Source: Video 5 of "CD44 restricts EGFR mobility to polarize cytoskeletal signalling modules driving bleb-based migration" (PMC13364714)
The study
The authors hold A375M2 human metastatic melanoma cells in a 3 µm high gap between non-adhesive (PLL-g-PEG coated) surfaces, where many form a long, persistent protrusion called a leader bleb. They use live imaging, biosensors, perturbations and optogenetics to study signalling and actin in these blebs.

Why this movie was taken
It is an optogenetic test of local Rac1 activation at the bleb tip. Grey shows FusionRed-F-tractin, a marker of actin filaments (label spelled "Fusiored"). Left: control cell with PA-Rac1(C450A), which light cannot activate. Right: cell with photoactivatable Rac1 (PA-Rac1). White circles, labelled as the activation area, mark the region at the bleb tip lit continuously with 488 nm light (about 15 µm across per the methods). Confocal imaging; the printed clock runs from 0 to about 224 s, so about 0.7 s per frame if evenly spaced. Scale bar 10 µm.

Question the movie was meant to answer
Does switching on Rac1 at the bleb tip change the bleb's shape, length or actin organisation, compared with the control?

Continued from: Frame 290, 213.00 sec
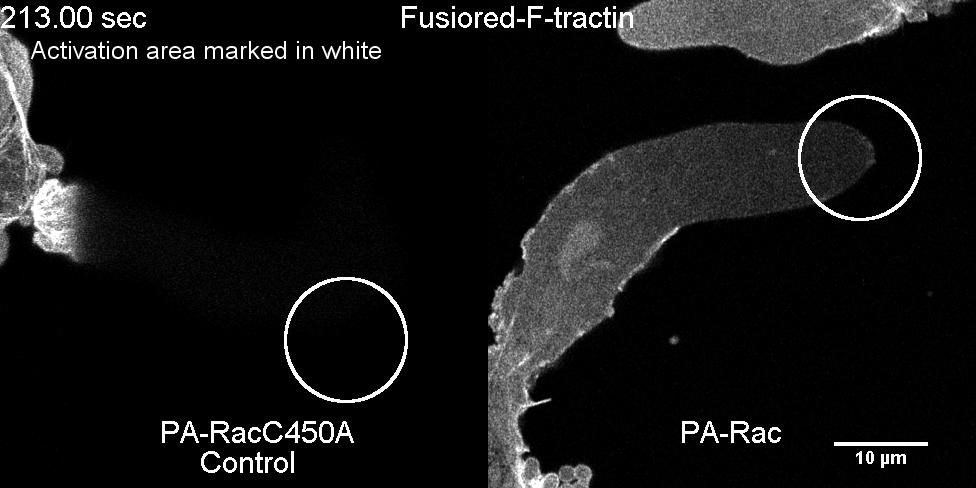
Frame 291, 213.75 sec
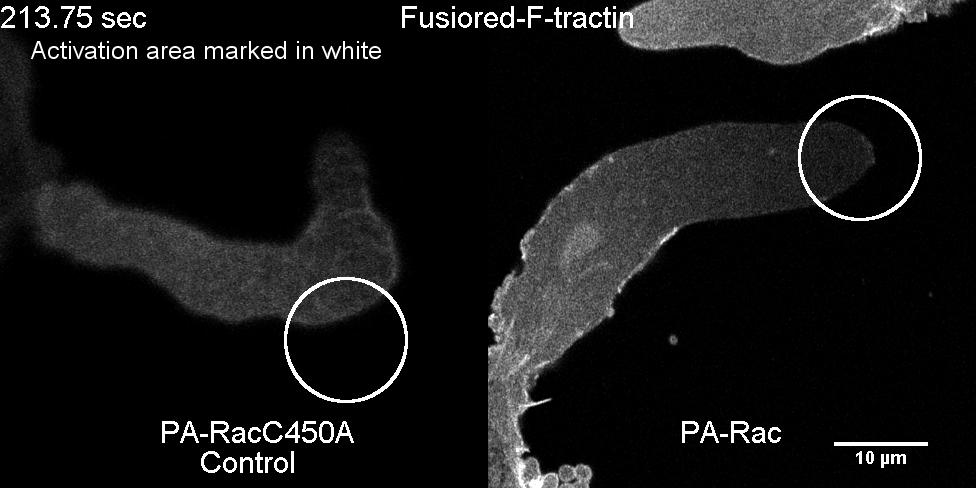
The control bleb is intact. Within 0.75 s its shaft, bend and side lobe return in almost the same places, with faint arcs still crossing the lobe, and a burst bleb could not reseal, reinflate and rebuild its cortex that fast. A focal shift, probably while the frame was being scanned, explains the loss, since the cell body and neck now go dim and blurred in turn.

The missing filaments at the neck and in the cell body therefore do not show actin disassembly. What survives is the bleb's architecture: a narrow neck, a bent shaft and a lobe growing away from the lit area, as expected if pressure and cortex still hold it.

The PA-Rac1 bleb does not visibly change. Its faint tip, with no new cap, and its basal spike persist.

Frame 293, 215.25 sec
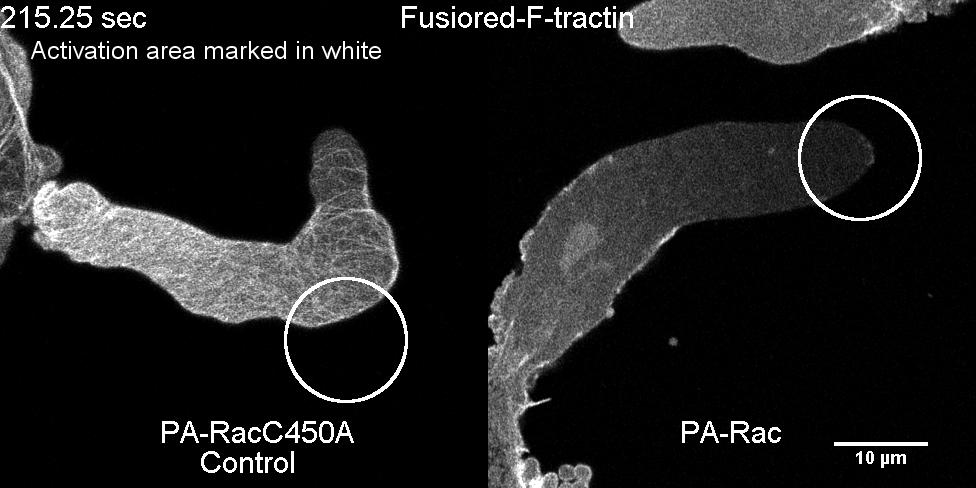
The control cell's cortex was intact throughout the dim spell. Within 1.5 s F-tractin filaments return along the whole bleb in an almost unchanged outline, first in the bend and lobe, then in the shaft, neck and cell body. Actin could not rebuild such an ordered network that fast, which confirms the focal shift.

The clear view shows a gradient that fits the treadmill. Spaced arcs cross the new lobe almost to its dim tip, so cortex has probably formed under most of the recently yielded membrane. A finer, denser mesh fills the shaft, and F-tractin is brightest where the rear lobe presses against the neck, as expected if flowing cortex is compacted there before it is dismantled. Thick bundles in the cell body run toward the neck and may carry tension there, and filaments have also formed inside the small bleb beside it.

The PA-Rac1 bleb does not visibly change: its faint tip still lacks both arcs and an actin-rich sheet.

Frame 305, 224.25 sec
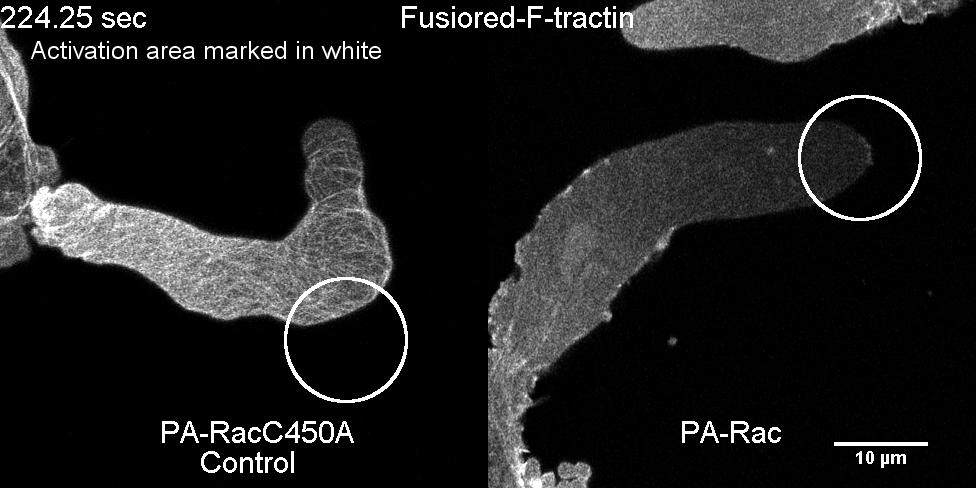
The control bleb keeps treadmilling to the end of the movie. Its side lobe advances about 2 µm and arcs extend closer to its dim cap, while the bend and inner corner move nearly 1 µm toward the neck (5-6 µm/min). On the cell body, one bleb beside the neck contracts as an F-tractin-poor bleb swells on the neck's other side by about 220 s, so pressure still finds weak cortex.

The PA-Rac1 tip retreats another 0.3 µm without a cap or actin-rich sheet, keeping a narrow F-tractin-rich rim. A lower-margin F-tractin patch brightens into a small bulge, so remodelling continues along the shaft. The basal spike shortens to a stub after about 220 s, through retraction or loss of focus, as the internal patch also blurs.

Overall, the PA-Rac1 tip held steady or crept forward before the light, then lost nearly 5 µm without renewing its front, starting about 15-20 s after the first light dose. This suggests Rac1 inhibits bleb growth, but light itself could contribute, the loss of tip bands is confounded by bleaching, the cells started with different flow and shape, and the control's growth also left the lit area.

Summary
Melanoma leader blebs work as treadmills: pressure pushes out membrane where cortex is weak, actin reassembles beneath it, and the cortex flows toward the neck, probably pulled by myosin II, which is concentrated there in other work (PMC4522647). The control keeps this cycle going. Its shoulder moves rearward at about 10 µm/min while a banded terminal extension replaces it (0-64 s). From about 55-60 s its growth shifts to a side lobe, which bends and forms a long secondary lobe with F-tractin arcs behind a dim cap (188-224 s). Flow slows to 5-7 µm/min as the rear lobe shrinks at the neck. The dimming near 213 s is a focal shift.

The PA-Rac1 bleb flows at only 2-4 µm/min throughout, already before the light. Its tip signal is steady until 14 s, then drops in steps every 3.75 s from 15.00 s, apparently with each light dose. The tip holds until about 25-30 s, then retreats 4-5 µm by the end without a new cap. Its distal shaft widens from roughly 8-9 to 10 µm, so lost length need not mean lost volume. F-tractin patches and projections appear along its margins from about 39 s, and narrow bright stretches on the tip rim from about 136-160 s.

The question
Partly. The 0, 64.50, 116.25 and 224.25 s frames show the PA-Rac1 bleb shortening, broadening and gaining marginal F-tractin, while the control keeps building banded new surface. The first 14 s look like a pre-light baseline, so the change from a steady to a retreating tip follows the light. This suggests that Rac1 activation stops front renewal and reorganises actin along the bleb margin. No lamellipodium-like sheet forms. The fading of the tip bands is weak evidence: signal falls by 15-20% in single frames, and a neighbouring bleb dims in the same frames only where it enters the activation area, so bleaching dominates. The control shows no such drops, so its light dose cannot be confirmed as equal. There is also one cell per condition, different starting shape and flow, and a control front that leaves the lit area; Rac1 activity is not measured.

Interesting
First, PA-Rac1 marginal patches arise far from the light, mostly along the shaft and base. Active Rac1 may spread before re-caging, or slackening membrane may fold. I am confident of the patches but not their cause; the mostly unlit neighbour also gains bright margins, so focus or another shared factor contributes. A Rac1 biosensor, a membrane marker and Arp2/3 inhibition would separate these.

Second, the PA-Rac1 shaft widens as it shortens while its cortex keeps flowing at its original slow rate. Front growth may have failed while retrograde flow continued, which would shorten the bleb without any change in myosin pulling; lower cortical tension could explain the widening. I am fairly confident of the shape change and of the unchanged shaft flow. Myosin II imaging and laser ablation of the cortex could test this.

Third, the control front turns away from the lit area and leaves regularly spaced arcs. Arcs probably mark successive former fronts (fairly confident); a leader bleb in another movie of this study, with no activation, also has a dim tip crossed by arcs. The turn could reflect local light damage or chance cortical weakness (uncertain). Dual membrane-actin imaging could test the arcs, and unlit cells or shifted illumination the turn.

